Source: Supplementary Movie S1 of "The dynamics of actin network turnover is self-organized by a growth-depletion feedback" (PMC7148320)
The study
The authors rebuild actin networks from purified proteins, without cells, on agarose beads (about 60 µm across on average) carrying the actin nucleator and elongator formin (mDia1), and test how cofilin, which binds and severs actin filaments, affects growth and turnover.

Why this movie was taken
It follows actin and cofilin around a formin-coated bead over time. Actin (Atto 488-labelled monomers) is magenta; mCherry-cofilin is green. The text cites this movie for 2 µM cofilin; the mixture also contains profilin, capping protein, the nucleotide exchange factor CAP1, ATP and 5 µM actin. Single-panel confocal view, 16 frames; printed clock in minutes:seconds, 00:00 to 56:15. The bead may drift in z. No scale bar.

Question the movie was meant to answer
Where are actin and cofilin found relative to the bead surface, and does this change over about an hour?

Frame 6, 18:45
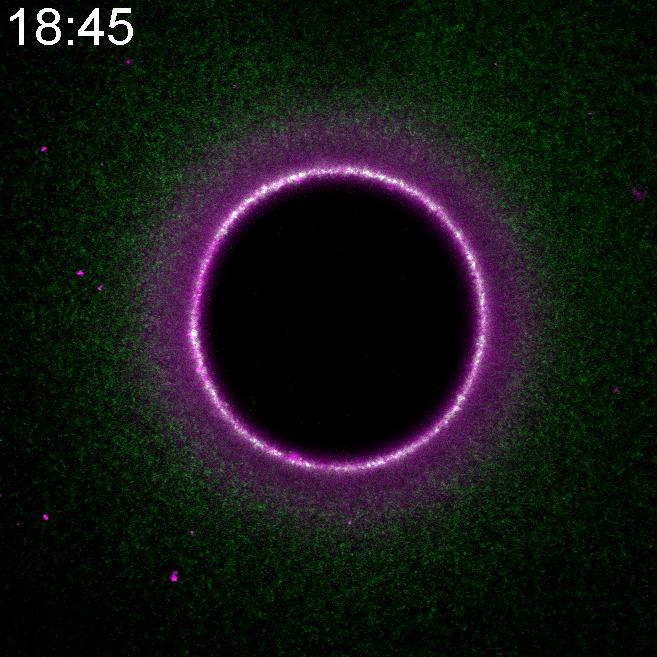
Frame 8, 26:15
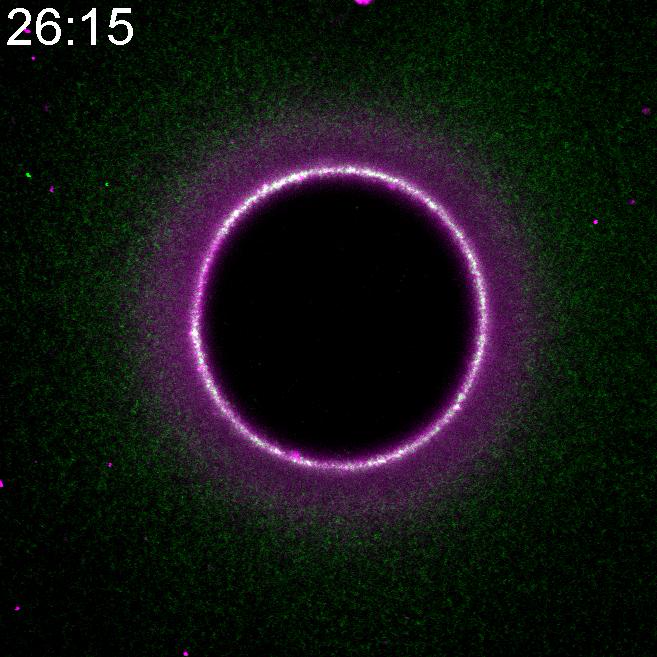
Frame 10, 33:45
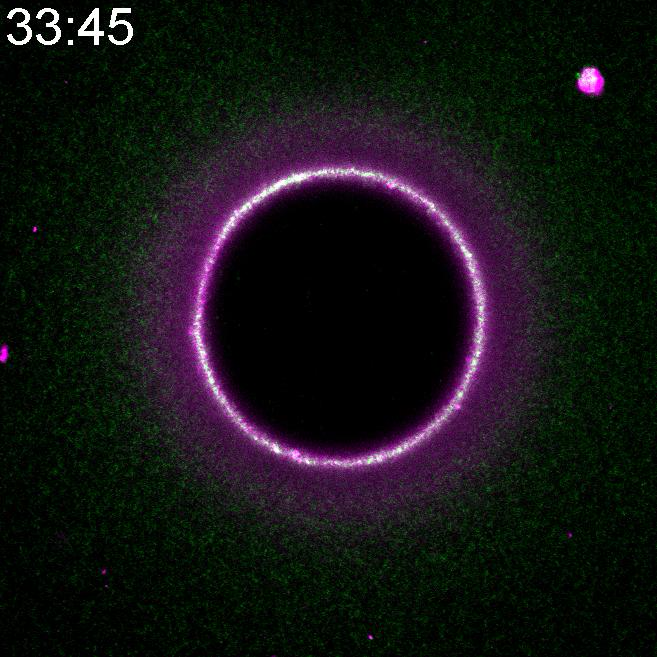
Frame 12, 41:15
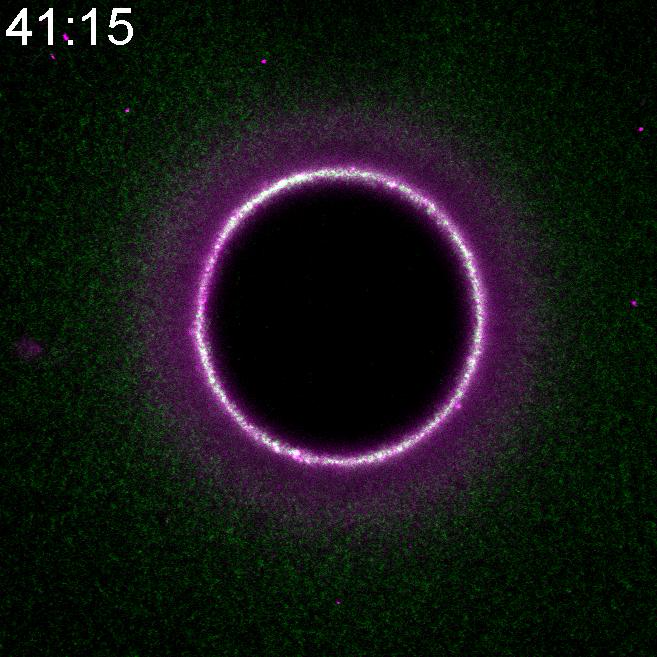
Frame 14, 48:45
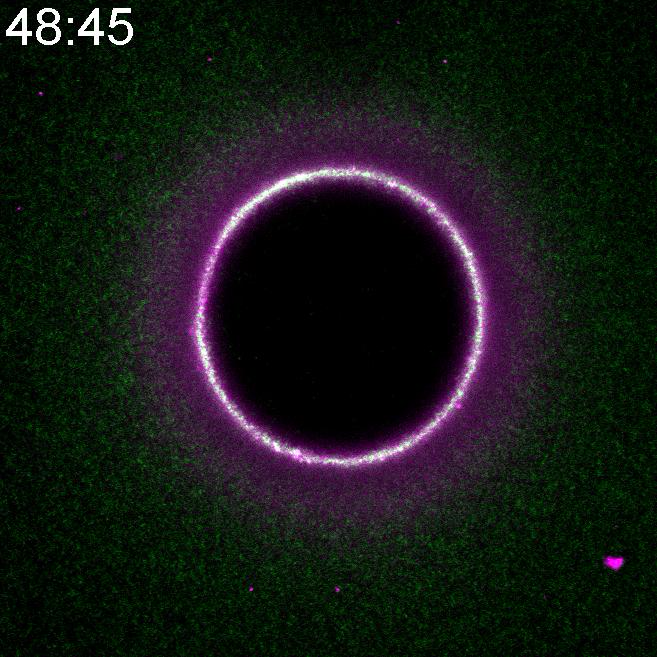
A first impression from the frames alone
The halo stays cofilin-poor for about 40 minutes, which argues against a simply stalled network. Seen: from 18:45 the halo keeps nearly the same reach and stays actin-dominated, although cofilin is present just outside it and on the rim just inside it. Established: filaments hydrolyse ATP and release phosphate within minutes, and cofilin speeds phosphate release. Inference: actin parked in the halo for 40 minutes should have aged and become decorated, so persistent low cofilin suggests halo actin is continually replaced, or that decorated segments are severed and lost quickly. The notes treated constant size as uninformative; the lasting nucleotide-age pattern may carry information about flux. Rivals are too little free cofilin, poor cofilin access to a dense network, or a cofilin signal that only looks low beside bright actin.

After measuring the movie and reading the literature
Cofilin-poor actin zone around bead, already reported
Around one bead that grows actin filaments, the actin just outside the surface stays low in cofilin for about an hour; the source paper already reports and plots this and explains it by constant actin renewal together with local exhaustion of cofilin.

Filaments here grow with barbed ends at a formin-coated bead and pointed ends in solution. Cofilin prefers old, ADP-bearing actin, so its position along the radius can act as a rough age marker.

What cannot be tested comes first. This movie shows one bead, with no bleach, pulse, assembly stop or late cofilin addition. It can show where cofilin is, not why.

What is seen: a cofilin minimum just outside the rim in 16 of 16 frames, about 0.6 of the outer peak from frame 6 on, in 16 of 16 sectors of four frames tested. Cofilin per actin stays well below that of the outer cloud with or without background subtraction. Against the finder's wording, the zone exists from frame 1, its cofilin falls by half to 41 minutes and ends near bulk level, and its raw ratio edges up at the end. Actin reach creeps slightly outward. Blur and clipping look too small to make the dip, but the blur test is limited by black pixels.

Repetition is partial. Movie S2 shows a rim, gap and cloud by eye on at least one bead, and a cofilin maximum off the edge on three of three beads, but a resolved minimum only weakly. My finer test on eight beads failed on centring. S2 lacks actin. The paper's Fig. 1a, S4b and S5 images show the zone on other beads. In Movie S3, one mixed-network bead at 3 µM, bare actin does become decorated.

The interpretation is partly supported, from the paper's other experiments: new monomers enter from the surface, faster with cofilin and CAP1, and surface FRAP persists for an hour at 2 µM. Neither was measured in the halo. More tellingly, at 100 nM cofilin recovery is near zero after 15 minutes and the network still stays mostly bare at one hour. Lasting bare actin therefore does not alone prove flux; shortage of cofilin can do it. The authors combine continuous elongation with local cofilin depletion, and depletion is also measured and modelled for branched networks in PMC6417862.

It is not new. The paper cites this movie for sparse cofilin near the surface over an hour, longer than ATP hydrolysis, infers fresh actin, and plots the zone.

One leftover: rim cofilin more than doubles although Fig. 2a shows little at one hour. The white rim is visible in published images, so this is a weak lead. A halo bleach at 2 µM and a formin-free bead with mCherry-cofilin would separate flux, depletion and direct binding.

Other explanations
1. Cofilin shortage or depletion with a largely stalled halo: about 15%. For: the 100 nM counterexample; halo and cloud cofilin fall together early. Against: sustained FRAP and label entry at the surface; far-field cofilin rises here while the halo stays poor. Not tested in the halo.
2. Poor cofilin access to a dense network: about 4%. Against: the densest layer, the rim, becomes cofilin-rich; PMC6417862 calculates little hindrance of diffusion in a branched network. A rim binding site on the bead itself is not excluded.
3. Display or optical artefact (bead shadow, z drift, looks low beside bright actin): about 6%. Against: dip in the cofilin channel alone, 16 of 16 sectors. Limit: processed 8-bit movie, unknown scaling, clipped mirror strip.
4. Decorated segments severed and lost quickly: not separable; probably part of the main explanation.

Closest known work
PMC7148320 (source, opened): same movie, observation and inference, with depletion as joint cause. Left as new: nothing in the main claim.
PMC6417862 (nearest other paper, passages opened): ADF/cofilin on treadmilling branched Arp2/3 networks; binding rate falls with time, and free cofilin is depleted near the network by up to 50% in simulation. Same: local depletion at dynamic steady state. Differs: branched networks, no formin bead; no bare zone found in the passages read.
PMC5505869 (search abstract only; not opened): monomer funnelling to barbed ends; a lead only.

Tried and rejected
Actin bleed-through: rejected as full cause of the rim, ratio doubles. Bead-edge blur: looks too small, limited by clipping. Black clipping in halo: 0-1% of pixels. One-sided effect: rejected, 16 of 16 sectors. Onset at frame 6: rejected, dip from frame 1. S2 re-measurement on 8 beads: failed on centring, gives no evidence either way. Five literature searches found no closer paper; the Arp2/3 fragmentation paper searched by title was not returned.

